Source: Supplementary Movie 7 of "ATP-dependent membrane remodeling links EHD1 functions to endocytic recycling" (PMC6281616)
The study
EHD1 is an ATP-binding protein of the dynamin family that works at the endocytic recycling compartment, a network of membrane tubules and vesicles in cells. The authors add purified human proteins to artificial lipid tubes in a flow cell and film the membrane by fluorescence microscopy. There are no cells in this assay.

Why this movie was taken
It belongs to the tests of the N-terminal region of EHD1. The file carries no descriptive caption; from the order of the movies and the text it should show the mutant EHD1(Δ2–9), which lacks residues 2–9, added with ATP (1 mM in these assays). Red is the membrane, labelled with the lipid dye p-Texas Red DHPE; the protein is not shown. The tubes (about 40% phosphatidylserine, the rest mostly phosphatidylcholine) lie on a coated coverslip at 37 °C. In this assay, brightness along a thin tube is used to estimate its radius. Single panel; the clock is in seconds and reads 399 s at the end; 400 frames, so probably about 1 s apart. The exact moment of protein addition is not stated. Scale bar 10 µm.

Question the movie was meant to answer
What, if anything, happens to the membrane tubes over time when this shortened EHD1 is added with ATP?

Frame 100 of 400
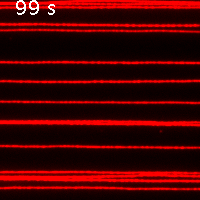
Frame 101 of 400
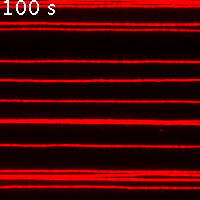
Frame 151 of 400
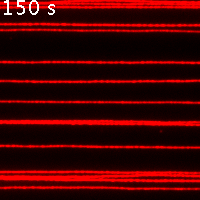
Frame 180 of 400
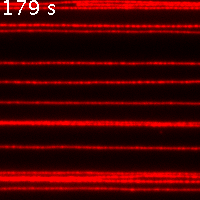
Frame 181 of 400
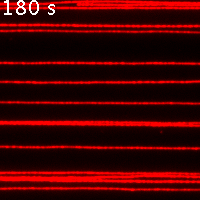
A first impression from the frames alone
Fine beading that stays arrested: no general coarsening and no cut of a single tube in about five minutes. Seen: every separate tube becomes a row of bulges about 1 µm apart by 91 s and is still finely beaded and continuous at 399 s, although single bulges fade, appear or shift over tens of seconds. Established: bulges linked by fluid necks would be expected to exchange lipid and often merge or coarsen, and full-length EHD1 with ATP is reported to bulge membrane and thin the stretches between until some break. Inference: something limits both coarsening and neck closure, perhaps EHD1(Δ2–9) assemblies that bulge membrane but turn over before the necks become narrow enough to cut. A steady early intermediate that does not progress would be a distinct phenotype for the deletion.

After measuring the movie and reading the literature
Mutant EHD1 beads tubes without cutting them
With ATP and a shortened EHD1, thin membrane tubes became rows of small bulges that kept changing for five minutes, yet none of the seven separate tubes in this one movie was cut, as the authors themselves report.

The movie supports the first reader's observation. All separate tubes bead at about frames 75-80, and 0 of 7 is cut by frame 400. On the four tubes measured for beads, density goes from 0.68-0.81 to 0.70-0.75 per micrometre. That is no general coarsening, but it is not perfect arrest: two of the four lose about a tenth of their beads, and bead contrast rises 11-22% on all four. Clipping could have hidden thinning necks, so I measured pixels beside the tube axis that are never clipped. The dips deepen by 0.03 at most. Individual beads change: about half of the pattern correlation is gone in 20 s, with weak position memory at 100 s.

Full-length EHD1 in Movie 1 starts with a similar bead density, has deeper dips on 5 of 5 tubes of similar starting brightness, and opens gaps in 9 of 16 tubes. The separation is not airtight. Among the brightness-similar tubes the count is 3 of 5 against 0 of 4 (p = 0.17), gain and radius are unknown, and each protein is seen in one movie. Fig. 6b shows that wider tubes are often spared even by full-length protein.

Two parts of the first reader's interpretation weaken. Bead turnover is also seen with full-length protein and overlaps the mutant's range. Lack of bead coarsening before cutting is seen on most full-length tubes too: density fell clearly on 2 of 8. What differs in these movies is bulge and neck depth, and cutting. Scaffold instability is therefore a reasonable inference, not something seen here, because the mutant protein is not imaged and no buffer control exists.

The source paper already reports the result: less prominent bulging, no fission, bulges that form without expanding and that dissipate and reform, blamed on an unstable scaffold. Fig. 9f matches this field and Fig. 9g plots bulges over 40 s. The nearest other work opened, on EHD2 filaments, gives the N-terminus a related structural role.

What is left as new is small: density and lifetime over five minutes, and one exception. In the top bundle a middle tube vanishes behind a blunt front from frame ~168, also visible in Fig. 9f. It may be a cut or a detached tube; its origin is hidden. The no-cut statement is therefore limited to the 7 separate tubes in view. Overall: real, and already in the source paper.

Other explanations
(1) Wider tubes than in Movie 1, about 20% as main cause: Fig. 6b gives about 20% cut at 15-20 nm and 10% at 20-25 nm with full-length protein, so 0 of 7 could arise by chance (0.8^7 = 0.21, inference). Against: the shallower dips at similar brightness, and the paper's general no-fission statement. (2) Neck thinning hidden by clipping, about 3%: tested with unclipped off-axis pixels, dips deepen by 0.03 at most; thinning below optical resolution is not excluded. (3) Passive pearling from flow, tension or osmotic change, about 5%: the authors say slow water flow gives bulges that quickly dissipate, whereas these last over 310 s; the decisive buffer + ATP control cannot be run here. (4) Slow or rare fission remains: one bundled tube is lost; it may be a cut, a detachment or a cut elsewhere. This would qualify, not replace, the main explanation.

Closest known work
PMC6281616 (opened, nearest): same movie, same phenotype, same explanation. Left as new: only the 5-min density and pattern-lifetime numbers, and the note on the bundled tube. PMC13427840 (opened): EHD2 without its N-terminus packs into tight filaments without membrane undulations; different protein, cryo-ET, cites the EHD1 result. PMC9741607 (opened): N-terminally truncated EHD4 filaments; no fission assay in the passages read. PMC13282721 (opened): review, summarises full-length EHD1 bulging, thinning and fission. PMC7018976 (not opened; abstract only): theory of beaded nanotubes from membrane or protein heterogeneity.

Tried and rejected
Lowest-pixel tracking of the bundle front failed and was redone with a threshold. Tube E kymograph jumped to its neighbour and was left out. Drift, duplicate frames and clipping were tested and do not explain the beads or their turnover. The gap detector was checked on Movie 1, where cuts are visible; in close pairs it can miss a cut or count a displaced tube. Lower bundle test was inconclusive: fixed rows between converging tubes give low values without a cut, and no cut is visible by eye in 4 frames. Movies 4-6 are simulations and were not opened.

